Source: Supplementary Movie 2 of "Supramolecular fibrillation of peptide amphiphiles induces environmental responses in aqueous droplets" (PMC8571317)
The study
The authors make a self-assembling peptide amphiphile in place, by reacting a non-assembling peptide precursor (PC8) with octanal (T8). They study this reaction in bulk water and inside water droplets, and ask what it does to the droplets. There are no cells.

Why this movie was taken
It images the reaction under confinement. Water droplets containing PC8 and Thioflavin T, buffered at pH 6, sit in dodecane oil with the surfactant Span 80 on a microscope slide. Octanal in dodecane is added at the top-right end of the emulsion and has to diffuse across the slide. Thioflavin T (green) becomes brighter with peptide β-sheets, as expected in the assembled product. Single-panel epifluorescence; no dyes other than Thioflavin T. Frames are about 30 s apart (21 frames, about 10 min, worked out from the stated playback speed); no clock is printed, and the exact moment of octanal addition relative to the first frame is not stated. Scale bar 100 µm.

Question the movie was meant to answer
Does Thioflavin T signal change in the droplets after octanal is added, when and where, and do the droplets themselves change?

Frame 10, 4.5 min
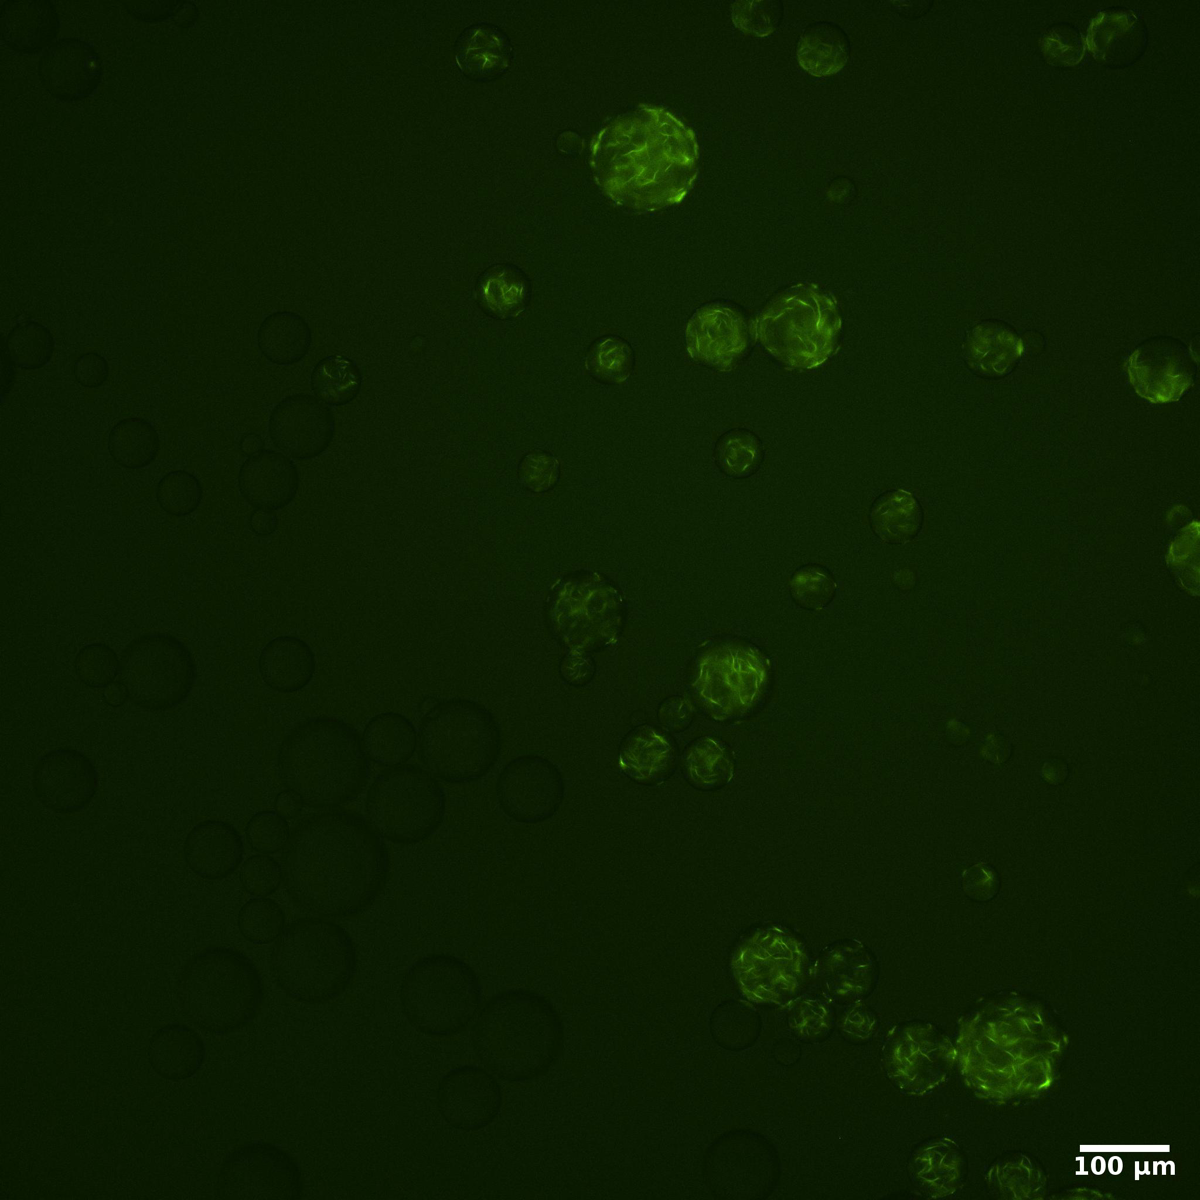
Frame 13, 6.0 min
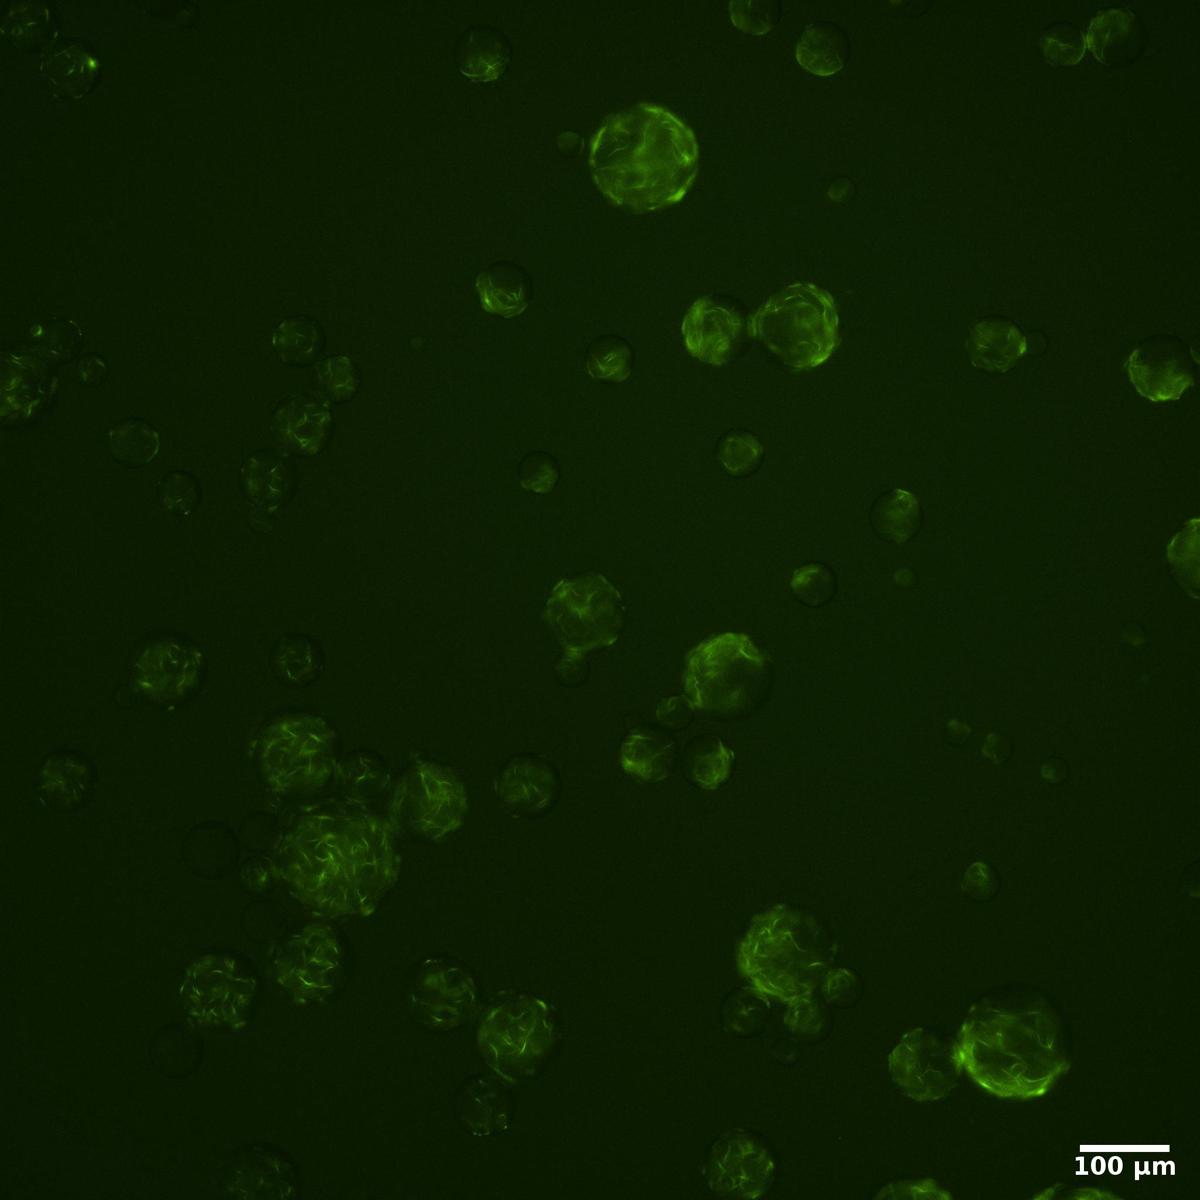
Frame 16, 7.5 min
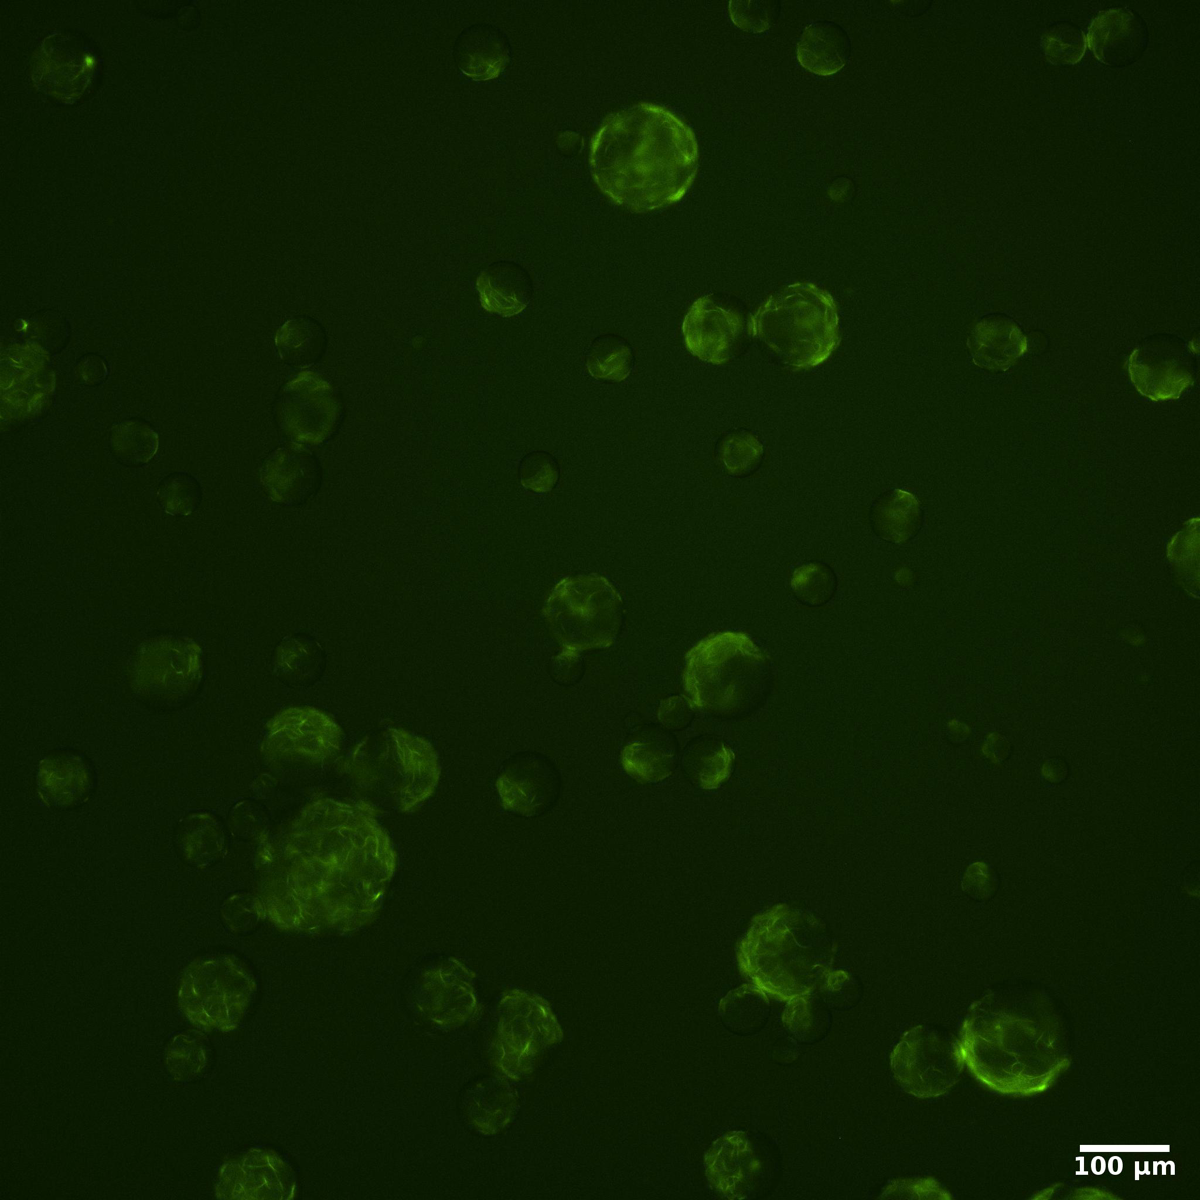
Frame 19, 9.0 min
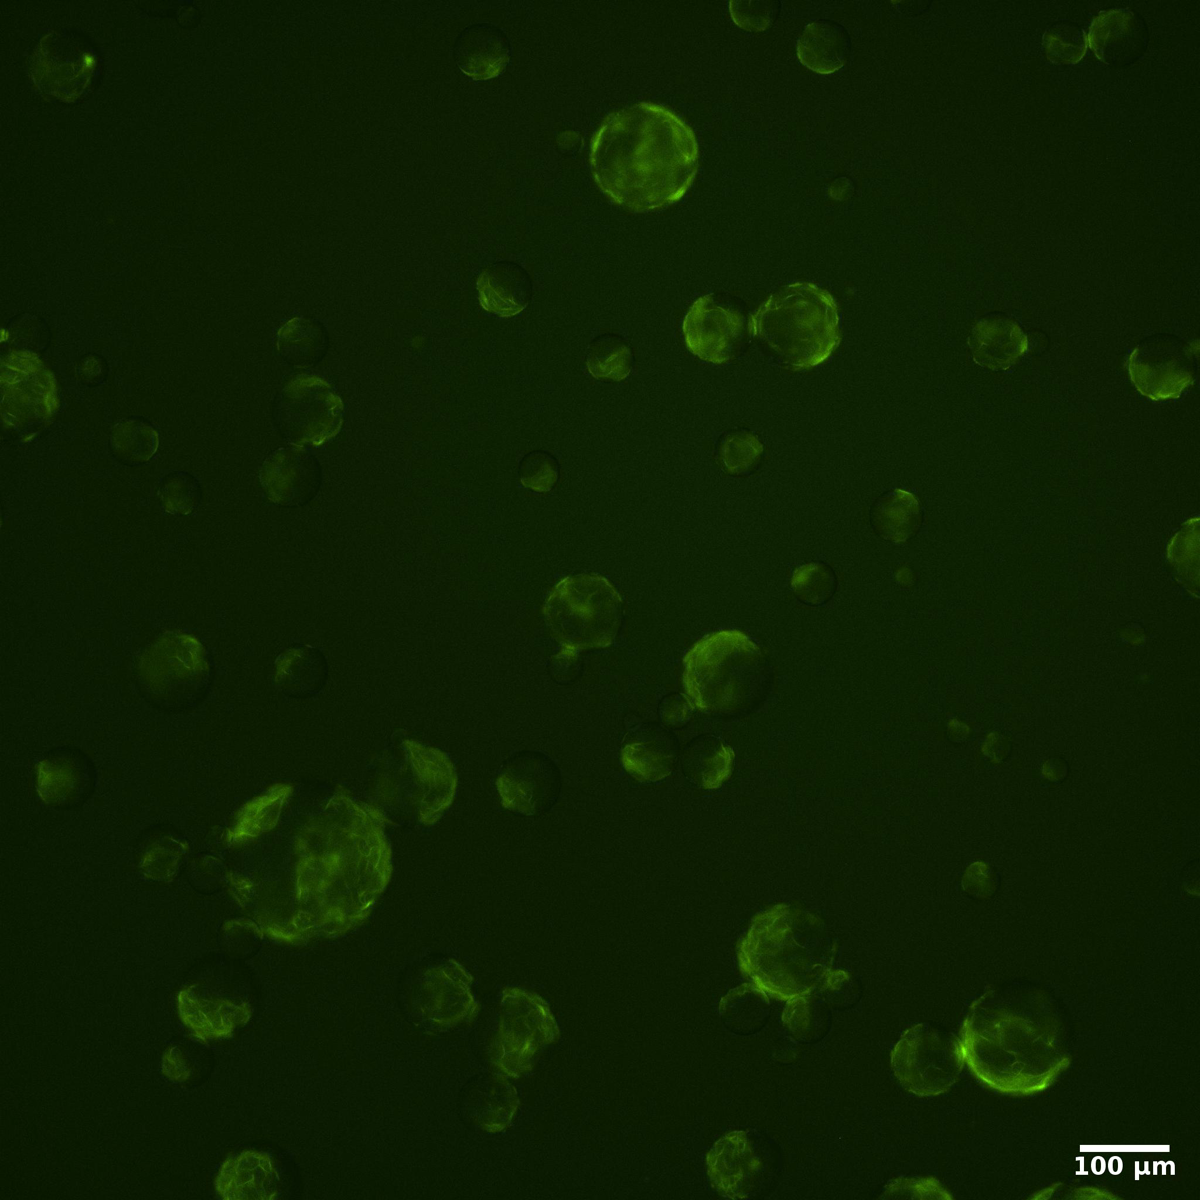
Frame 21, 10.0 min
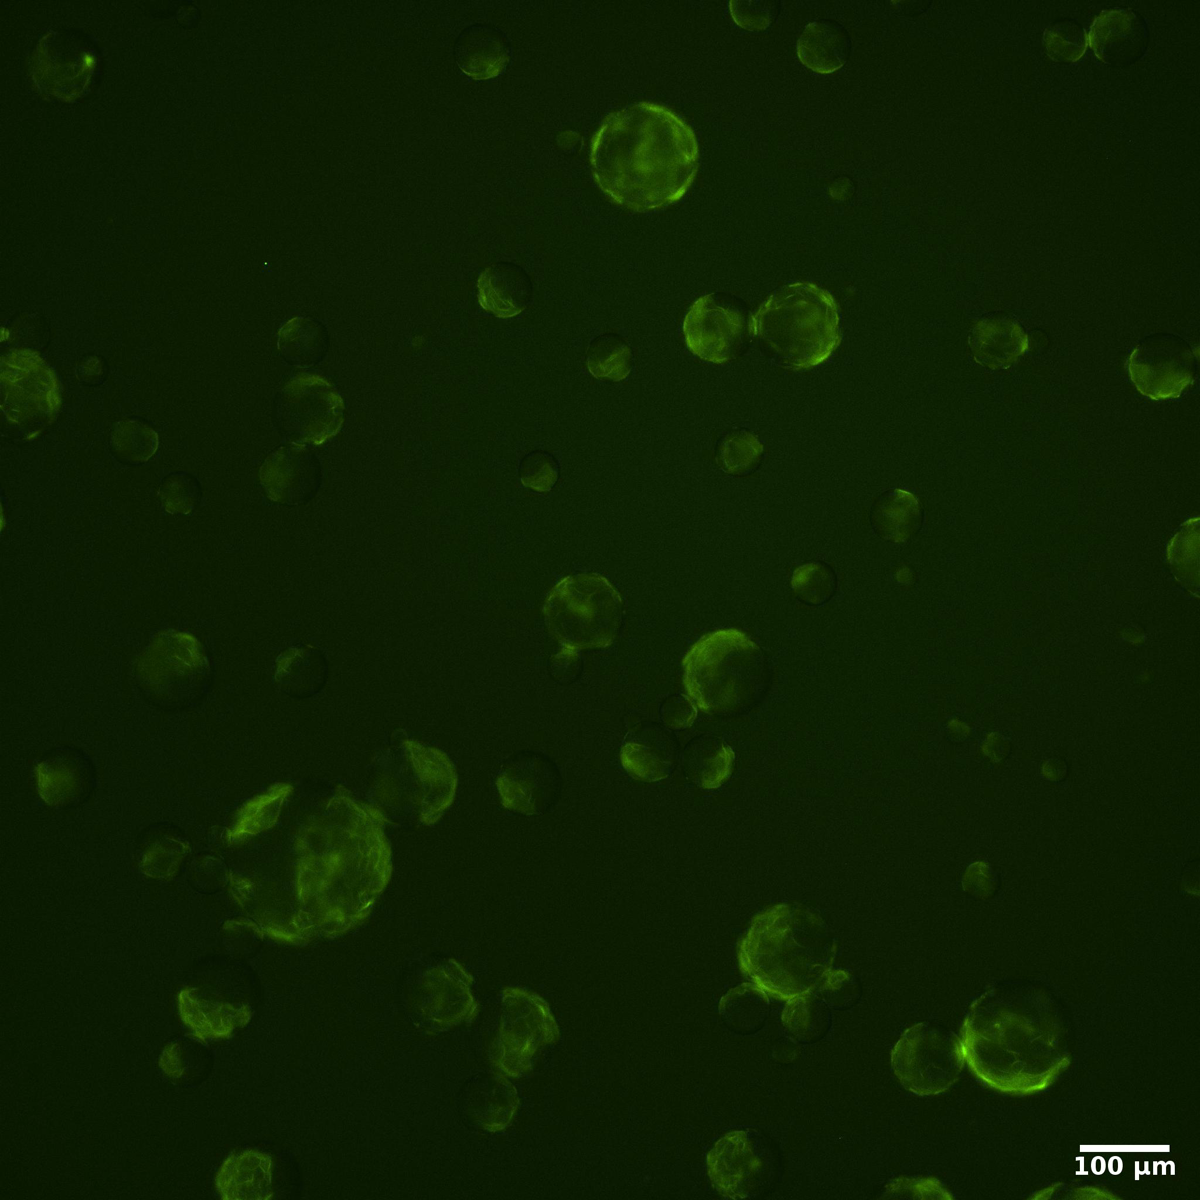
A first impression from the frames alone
Small satellite droplets light up, then lose most fibre signal except at the contact with the larger neighbour. Seen: these satellites show Thioflavin T-bright streaks around 4.5-5.5 min. By about 6.5-8 min their interiors are nearly dark, while bright strands remain at the contact or neck and the outlines persist to 10 min. The larger partners stay bright. Inference: the small droplet's interfacial network is drawn to the contact, adheres there, or is pulled into the partner's network without the water merging. This would be directional transfer or collapse from small to large. Alternatives are fibres moving out of focus, dye depletion, bleaching, or glare from the brighter neighbour. The notes describe fibres at contacts but not this loss of signal from the satellites.

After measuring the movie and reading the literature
Fibres in small droplets gather to one side
Small water droplets touching larger ones mostly keep their peptide fibres, which bunch up on one side; half of the droplets without a neighbour do this too, and the side is not reliably the one touching the neighbour.

The idea that small droplets lose their fibres to, or toward, a larger neighbour did not hold up. Two tests went against it. The satellites mostly keep their signal, and in further touching pairs the fibres usually end on the side away from the neighbour.

What is there is a shift within the droplet. Water droplets carrying a peptide precursor fill with fibres as octanal arrives. The three places named by the first reader hold five satellites. In S1 the half facing away fell from 7.8 to 2.0 grey levels between 5 and 10 min, the half facing the partner rose from 11.7 to 20.4, and the mean hardly changed (9.6 to 9.4). S3R and S3M behave alike. S3L dims overall by 31%. S2 does not dim, and its bright arc comes to lie beside the contact only at the end.

Droplets without a neighbour provide the comparison. Measured along each droplet's own axis, 5 of 5 satellites and 5 of 10 isolated droplets become clearly one-sided. I10 goes from polarity 0.02 to 0.42 and its far half from 10.9 to 0.3. Median signal kept is 0.90 and 0.88. One-sided gathering is therefore not peculiar to satellites, though it is not universal: three isolated droplets show no fall of the far half. Whether satellites do it more often cannot be told from these numbers.

Does contact choose the side? The five named satellites lean toward their partner (mean cosine 0.62), but they were picked because their contacts looked bright. In ten further pairs 7 of 10 caps point away, and over all 15 there is no bias (0.05, p=0.39). I have withdrawn that claim. It remains possible that small bright bundles form exactly at the contact, which my inner-disc measure leaves out.

Bleaching cannot brighten one side while dimming the other, and glare is too weak in three of the satellites. Movement in depth and small transfer across the neck remain untested, because there is no stack over time and no second label.

By eye, contacts are bright in Movies 4, 10a and 10b, and crescents are common in Movie 8. The paper already plots bright cortex at contacts (Supplementary Fig. 11, n=24) and the middle losing signal to the edge (Supplementary Fig. 5), and pictures one-sided droplets in Supplementary Fig. 8 without describing them. Polar networks in small droplets are known for actomyosin (PMC7173961). What is left is a modest description from one movie, with its cause unknown.

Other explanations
1. Directional transfer from small to large (first reader): 5%. For: S3L loses 31% and bright strands lie at necks. Against: the other 4 of 5 keep 0.87-1.19; isolated droplets lose as much (I9 0.58, I8 0.72). Small transfer is not excluded; labelled peptides are needed and cannot be tested here.
2. Contact adhesion sets the side: 10%. For: the first five satellites lean to the contact (mean cosine 0.62). Against: ten further pairs give -0.24, with 7 of 10 away. A local effect at the rim remains likely from the paper.
3. Fibres leaving focus or rotating: 7% as main cause; no stack over time exists to test it. Against: epifluorescence collects out-of-focus light, the mean is mostly kept, and fibre-rich sides brighten. S2 does appear to turn.
4. Bleaching or dye depletion: under 3%; one side brightens as the other dims, and movie mean green stays 31.4-31.8 from frame 14.
5. Glare: under 5% as main cause; up to about 7 grey levels near contacts, enough to make S3L's contact half (7-10) unreliable, too little for S1, S3M and S3R at 20-32. Glare from other planes untested.
6. Octanal direction sets the side: not supported; resultant 0.27 in 12 droplets.

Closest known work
PMC8571317 (source, opened) is nearest: core-to-cortex migration and bright contacts are already plotted. Left over is only a description: the network becomes one-sided, with total mostly kept, in touching and isolated droplets. PMC7173961 (passages opened): contracting actomyosin in water-in-oil droplets is polar in small and central in large droplets, through attachment to the boundary; same one-sided result, but motor-driven. PMC11322001 (passages opened): ThT-stained peptide fibres lie at the cortex of water-in-oil droplets; nothing in the passages on one-sided caps or touching droplets. PMC3996625, PMC7349012 and PMC12934255: abstracts only.

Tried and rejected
My first version claimed that contact biases the cap (p=0.023, n=5). I tested it on ten further pairs and it failed, so it is withdrawn. That version also said isolated droplets 'do the same thing'; the count is 5 of 10. Automatic circle fits jittered for satellites, so centres were fixed by hand for frames 13-21; the ten pair circles were also set by hand from frame 21 and physical touching was judged by eye. Octanal direction was weak. Using inner 0.65 radius gave the same result for pairs (mean cosine -0.32).

